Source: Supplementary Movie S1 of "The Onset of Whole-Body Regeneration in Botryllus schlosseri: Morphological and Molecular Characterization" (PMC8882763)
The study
The authors work on a colonial tunicate whose small individuals (zooids) sit in a shared soft matrix, the tunic, and are joined by a network of epidermis-derived vessels outside their bodies. The vessels end in blind tips called ampullae and contain mesenchymal cells called hemocytes. The authors remove zooids and buds by microsurgery and study the early response.

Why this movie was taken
It is cited in the introduction, to illustrate the colony's vascular system before any experiment is described. It is a single transmitted-light view without fluorescent markers, apparently near a colony edge. The species is presumably Botryllus schlosseri and the colony presumably not operated on, but neither is stated for this movie. Frame interval, duration and scale are not given, and no clock or scale bar is visible.

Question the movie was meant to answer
What do the vessels, the ampullae and the cells inside them do over time in a living colony?

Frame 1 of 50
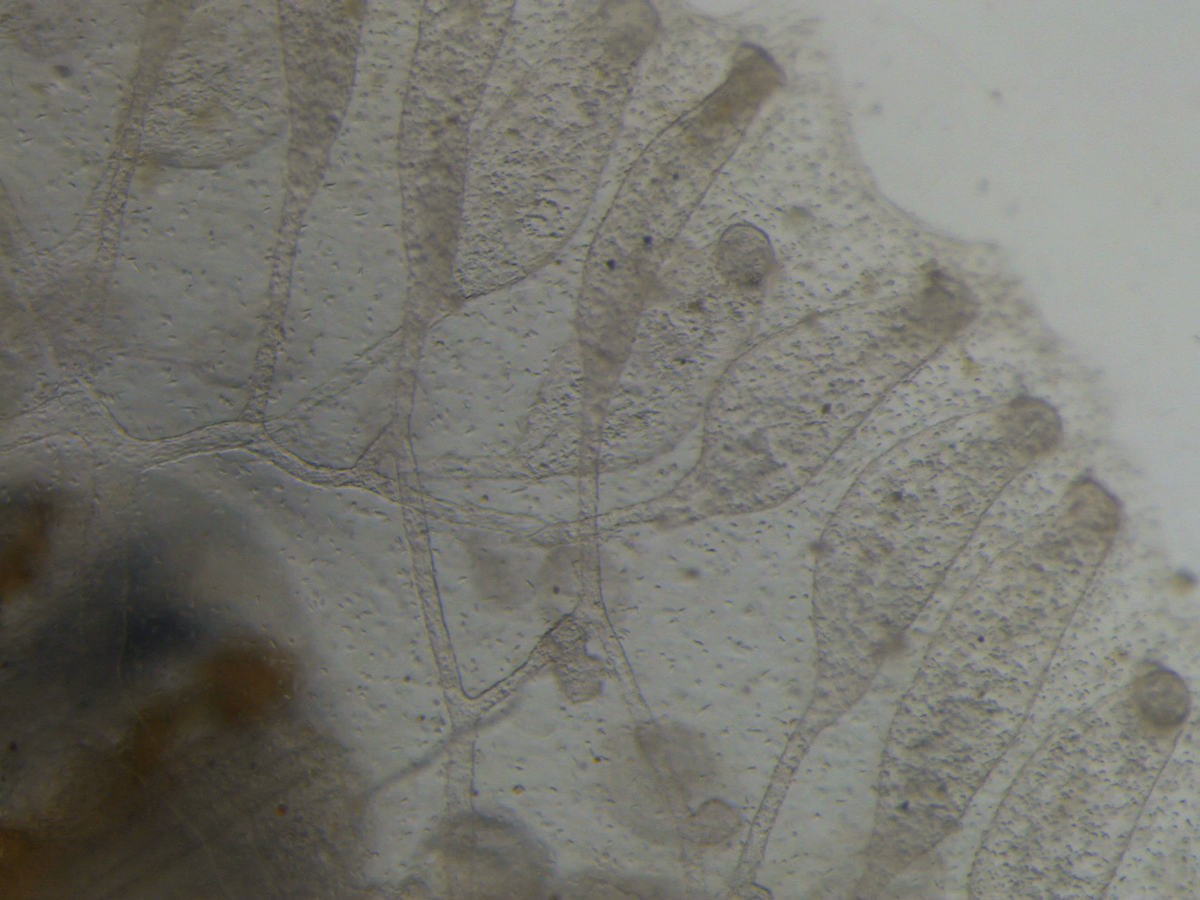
The colony's zooids share a circulation that extends beyond their bodies. Vessels lined by a single layer of epidermis run through the tunic, branch and join, and end near the colony margin in blind sacs, the ampullae. In other work on *Botryllus*, tubular hearts in the zooids push hemolymph and periodically reverse its direction, while the ampullae contract and refill, acting as reservoirs and auxiliary pumps. Those contractions can keep blood moving after zooids are removed, which is why this network matters for whole-body regeneration. The movie asks how vessel walls, ampullae and hemocytes behave together over time.

Here a probable zooid, with brown masses that may be gut, lies beside narrow vessels that fork and feed a fan of ampullae reaching the tunic edge. Most ampullae are wide and packed with granular hemocytes, so they appear to hold much of the local blood volume, whereas their stalks are slender. Several tips are dense and cap-like, consistent with the thickened tip epithelium known from other studies, which helps with attachment and tunic secretion, though packed cells could add to the darkness. Small cells scattered between vessels are probably tunic cells. One still frame cannot show flow direction or which ampullae are contracting.

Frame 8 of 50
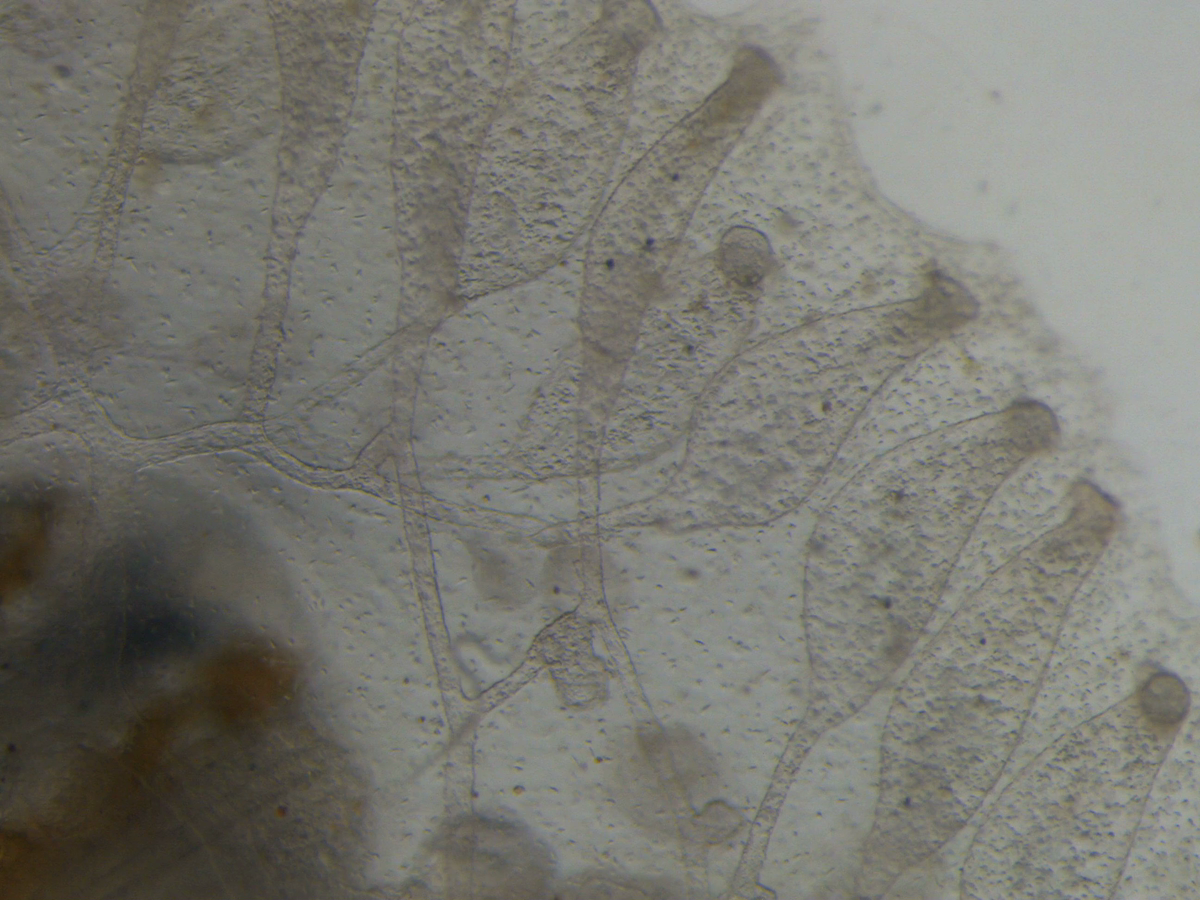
Several marginal ampullae have changed shape together: their tip ends narrow while their basal halves swell. In the ampulla in the middle of the fan the neck behind the cap loses about a sixth of its width as the base gains about a quarter, and its neighbours along the margin do the same. This fits the epithelium contracting distally and squeezing hemolymph and hemocytes back toward the base.

Some of the swelling probably comes from the vessels too. The stalk of a large ampulla nearer the zooid more than doubles in width. In the marginal neighbour of the middle ampulla, a dark smudge near the stalk is followed by a dark cell well inside the base, which then hardly moves. If they are one hemocyte, it was carried in from the stalk side, against the direction of emptying. Two dark cells in another ampulla barely move, so they are probably attached to the wall or lodged, and the base of that ampulla has not yet swollen.

A thread-like body lying across the lower vessel fork lifts one end and bends it into a hook while the vessel walls keep their outlines. It is probably a separate, mobile organism, perhaps a nematode, rather than part of the circulation.

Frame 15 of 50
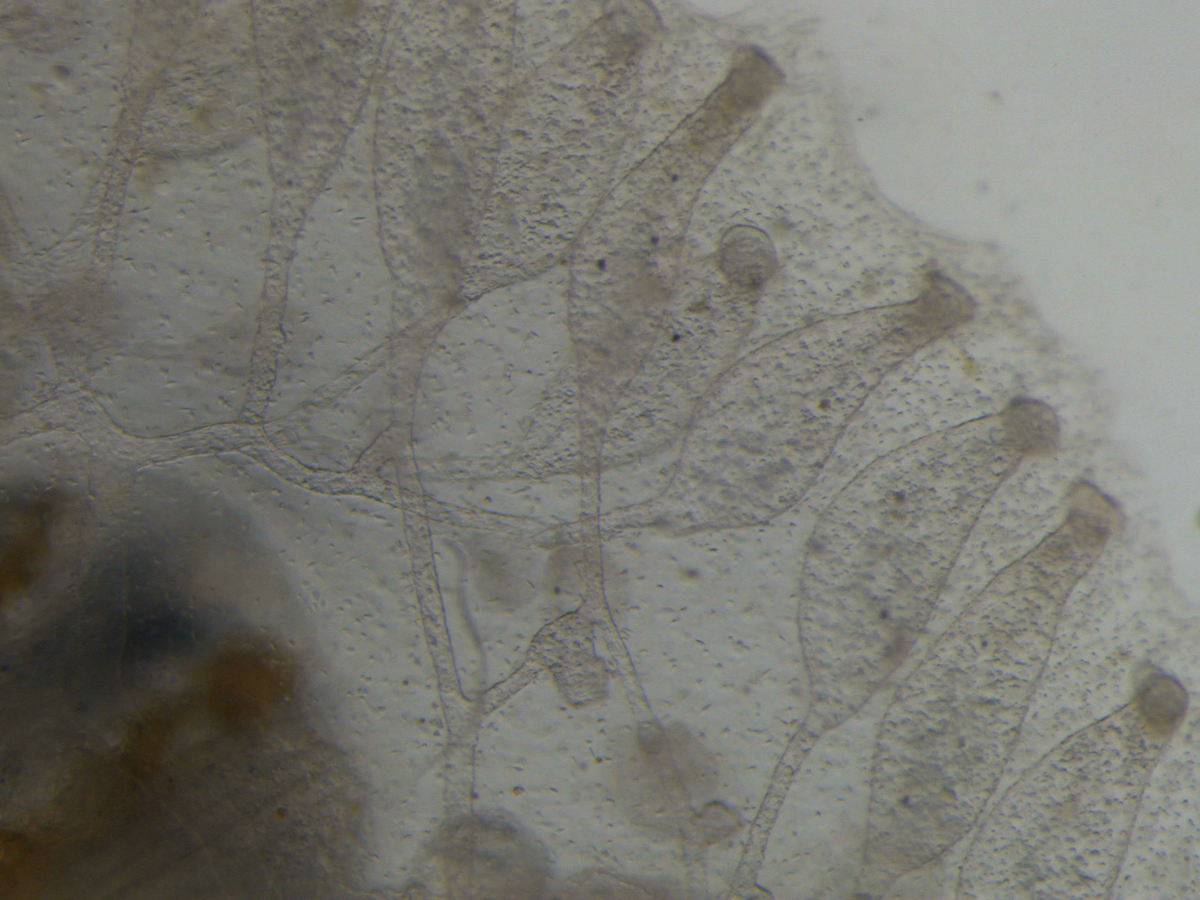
The marginal ampullae come to the end of their contraction, while those nearer the zooid swell, so hemolymph is probably being redistributed through the shared vessels. Behind the caps at the tunic edge the walls draw a little closer and then hold, and the base of the middle ampulla stays broad. In the ampulla with the two dark cells the base widens by about half, just above a still-slender stalk, while its own tip narrows only slightly. Its tip alone is therefore unlikely to have supplied that volume; inflow through the vessels, driven by other ampullae or by a heart, probably helped.

The two dark cells spread apart by about a third as their ampulla's base widens, as expected if they sit on or near its walls. In the round-capped inner ampulla behind them, a third dark cell creeps toward the cap, which suggests slow inflow there while the marginal tips are still narrow. In the middle ampulla's neighbour the dark cell drifts slightly the other way, toward the base.

The thread-like organism bends, shifts across the vessels and straightens while their walls hold still, which supports independent movement outside the circulation.

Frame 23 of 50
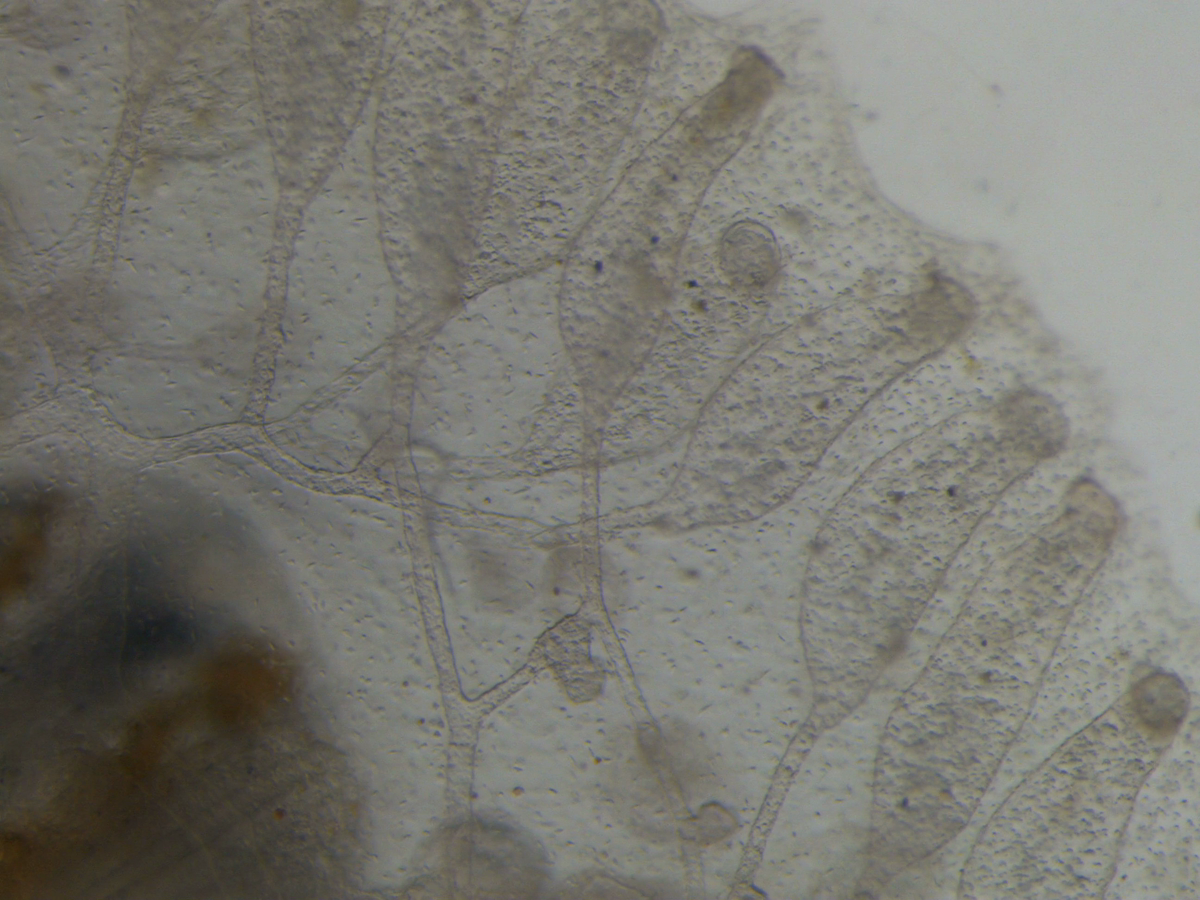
The marginal ampullae pass from contraction to refilling: hemolymph now moves toward their tips, probably because the distal epithelium is relaxing while vessel pressure pushes in. In the middle ampulla and its neighbour along the margin, the neck behind the cap widens by about 30% and the caps broaden and look less dense, as packed tissue or cells would when stretched; the middle one's base draws in. In that neighbour the dark cell first slips a little farther toward the base, then rides quickly toward the tip as the neck opens. The dark cell in the round-capped inner ampulla has also moved tipward and stops short of the cap, so two ampullae now show inflow by their hemocytes.

The phase is not quite shared by all. The ampulla holding the two dark cells reaches its greatest basal width only now, and its tip begins to reopen late in the interval. The ampullae may be following one slow cycle with a delay between them.

The thread-like organism leaves the lower fork and coils near the upper vessel junction, supporting independent movement.

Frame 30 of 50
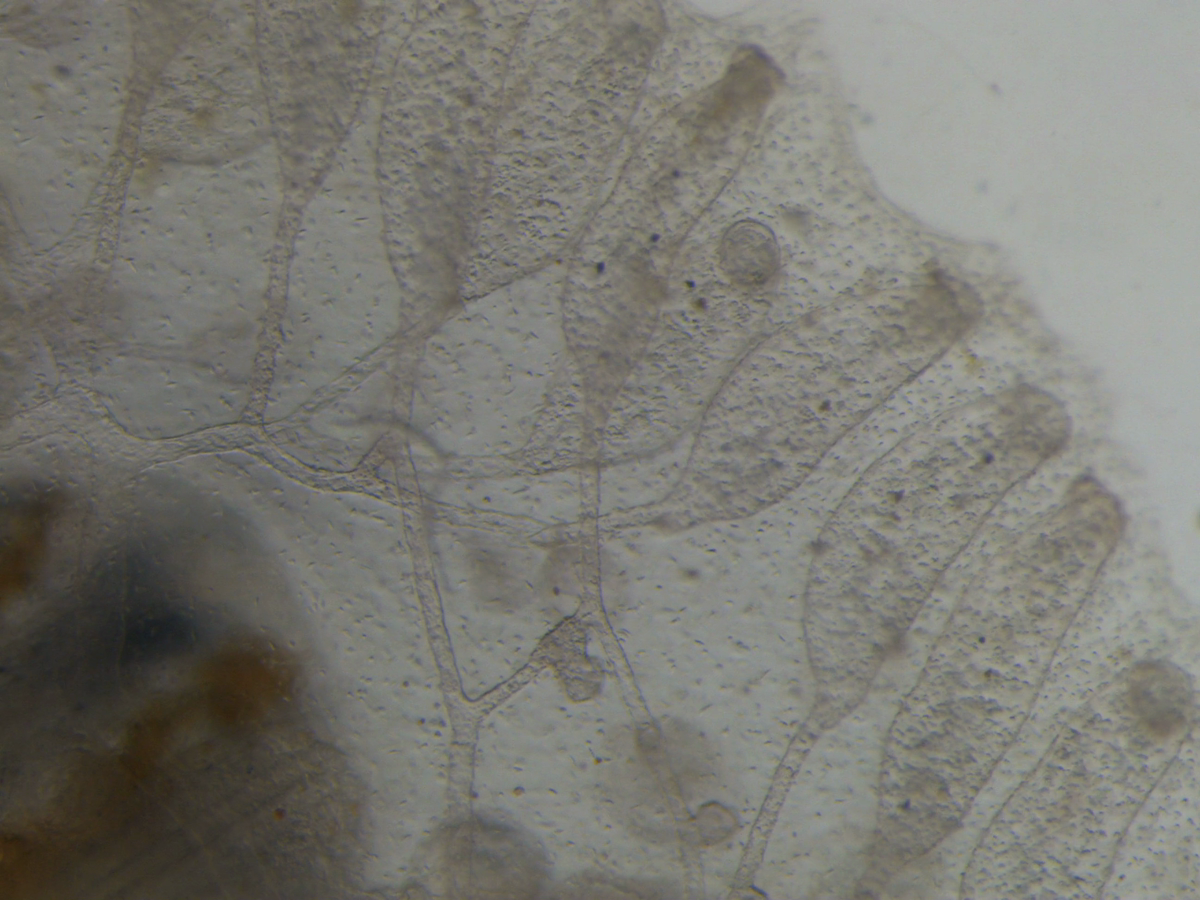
Refilling now involves the whole fan, with hemolymph moving from swollen bases into relaxing tip ends. The ampulla holding the two dark cells, which lagged before, changes most: its tip end widens by about a third as its base draws in, while those two cells stay put, supporting attachment or lodging. Along the margin the necks approach full width, and at the far end of the fan another cap turns from compact and dense to broader and paler. Distal relaxation and stretching would explain this, although its softer outline suggests that some of the cap has also left focus. The ampullae open in overlapping periods, so a shared slow cycle with modest delays fits better than independent beating.

In the marginal neighbour the dark cell moves quickly tipward at first, then stops short of the cap. It is probably a hemocyte carried by inflow that slowed as the tip filled, or that caught on the wall. Other dark spots in that ampulla hardly move.

The inner ampullae narrow, as does the wide stalk of one of them, so they may be returning volume to the shared vessels, but no hemocyte can be followed through a stalk.

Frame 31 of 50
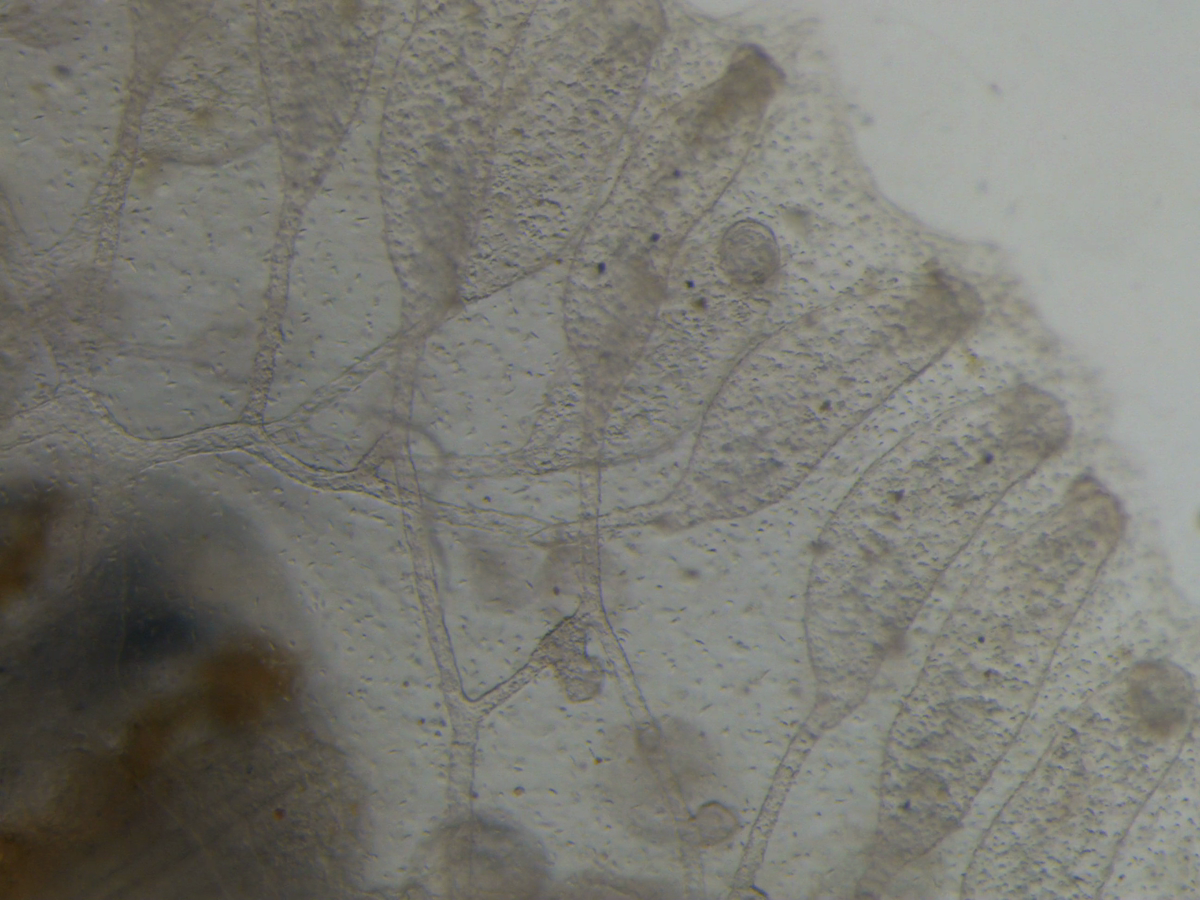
Refilling has levelled off along the margin but not everywhere. The marginal ampullae keep the widths of their necks and bases across this single step, whereas the ampulla with the two dark cells goes on widening a little at its tip end and narrowing at its base, so its refilling trails theirs. Its two dark cells stay in place, again suggesting attachment or lodging, and the dark cell that stopped short of the cap in the marginal neighbour has not moved back or forward. That cell's rest fits an inflow that has run out once its ampulla is full. The packed hemocytes cannot be matched one by one between the frames, so a steady outline does not rule out circulation inside.

The clear movement is outside the circulation. The thread-like organism slides and bends at the upper vessel junction, drawing in its extended end while part of its body lies along the descending vessel toward the lower fork. The vessel walls beside it stay still, which further supports independent locomotion rather than a pulse of hemolymph.

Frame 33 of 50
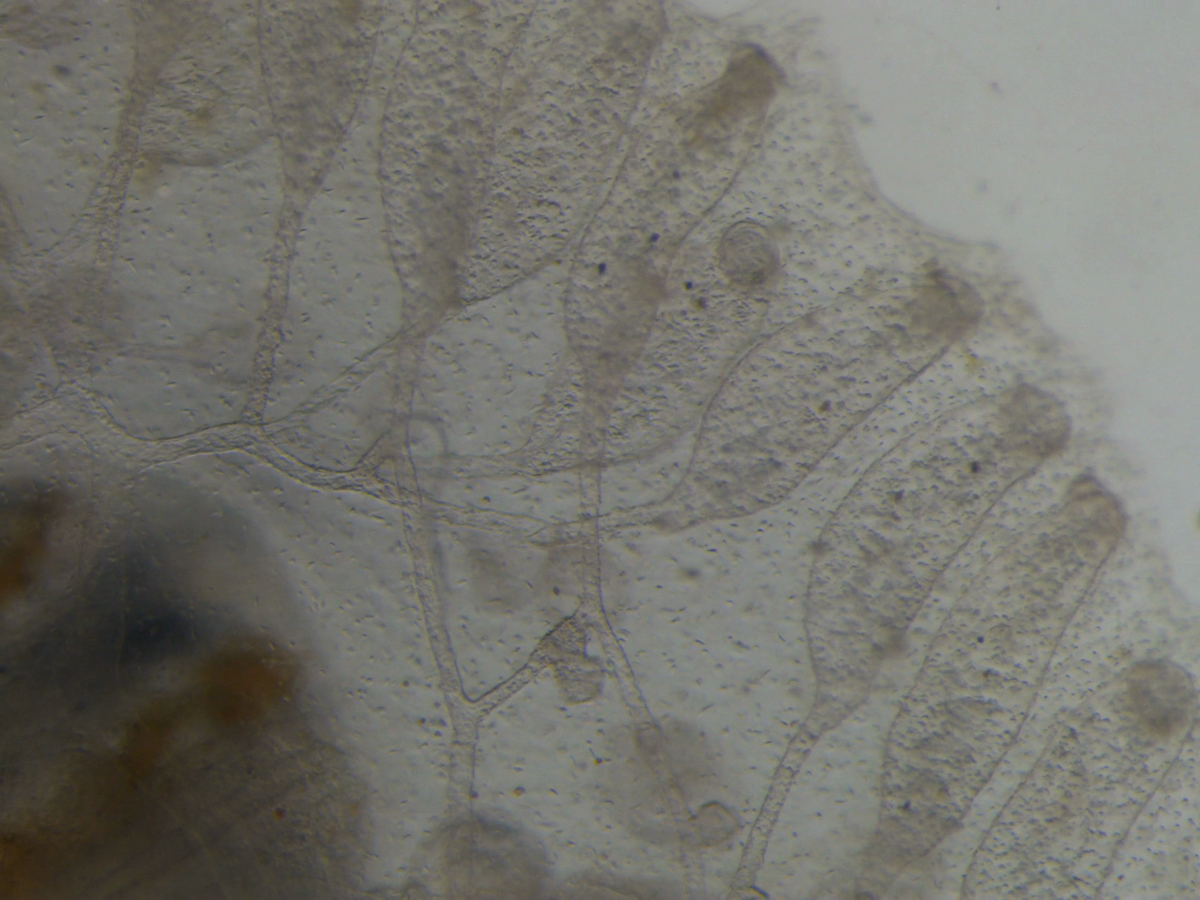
Refilling has peaked in the marginal ampullae, and in the middle ampulla's neighbour inflow may be giving way to a weak backward movement. The dark cell that had stopped short of the cap slips a little toward the base, while a dark spot farther down the same ampulla keeps its place. This suggests that the cell is free in the hemolymph, which weakens the idea that it had caught on the wall. The slip could mark the start of renewed distal contraction or a reversal of vessel flow, but one short displacement could also be local swirling. The ampulla's neck has stopped widening without yet clearly narrowing, so a new contraction is not shown. The light level drops in the same step, so some time may have been skipped, and the slip gives no speed.

The ampulla with the two dark cells is still opening slightly at its tip, behind the others, and those cells remain fixed. Outside the circulation, the thread-like organism curls more tightly at the upper vessel junction, while the vessel walls stay still.

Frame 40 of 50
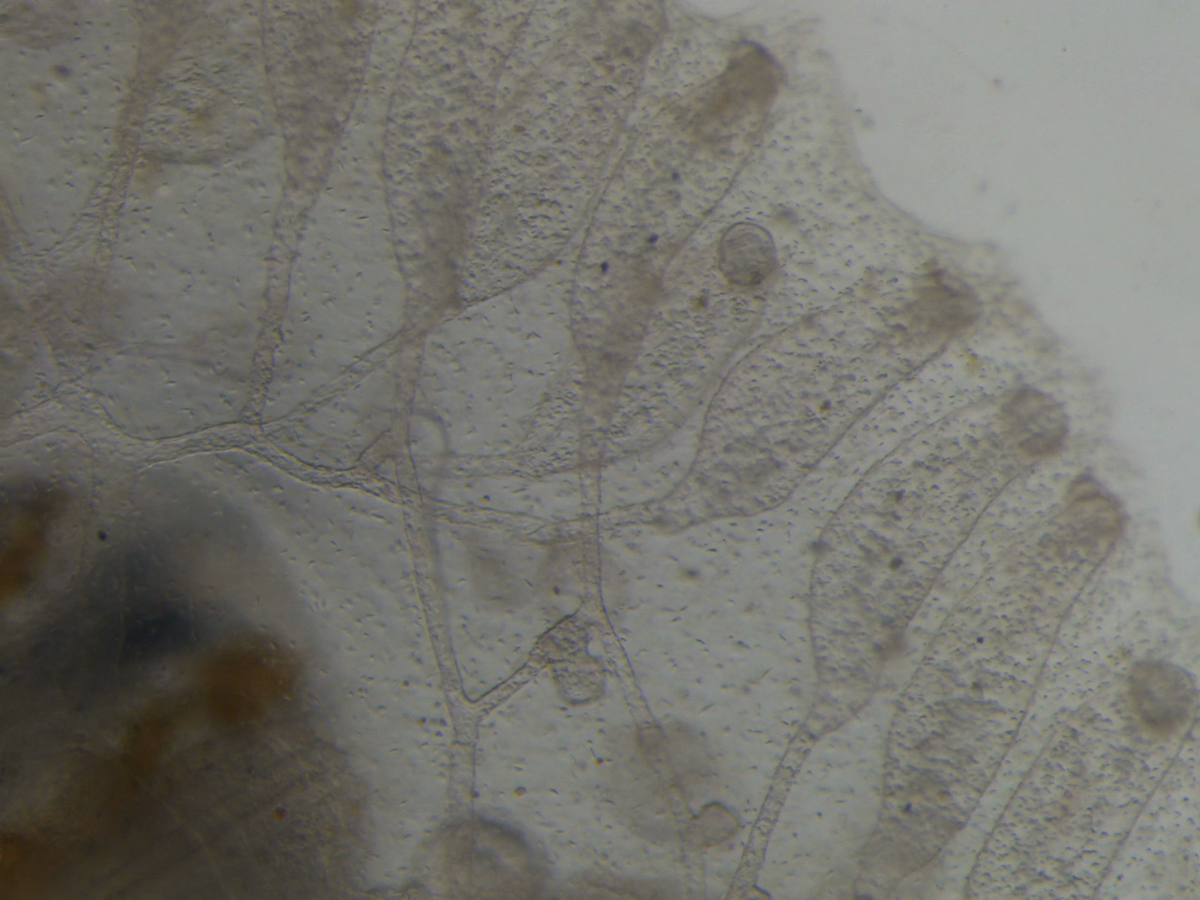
The fan is turning from refilling to renewed emptying. In the marginal neighbour, the dark cell creeps toward the base, then is last seen much farther down in a single fast step, while the spot below it holds its place. Its cap has meanwhile grown more compact and rounder, with walls drawn in behind it. The necks of the other marginal ampullae, including the middle one, narrow slightly over the same interval. Distal contraction pushing hemolymph back is the likely cause, though falling vessel pressure could add suction. The earlier small slip now looks like the start of this backflow rather than local swirling.

The round-capped inner ampulla reverses sooner: of two dark bodies lying close together there, the hemocyte that had come up from below shifts toward the base early and disappears, while the browner one stays, so free and retained cells probably coexist. The ampulla with the two fixed dark cells is the late one again: its tip reaches full width only now, as its base goes on narrowing. Its timing therefore differs from the margin by a delay rather than by a separate rhythm. Whether the displaced volume goes through the stalks cannot be seen. The thread-like organism remains coiled at the upper junction.

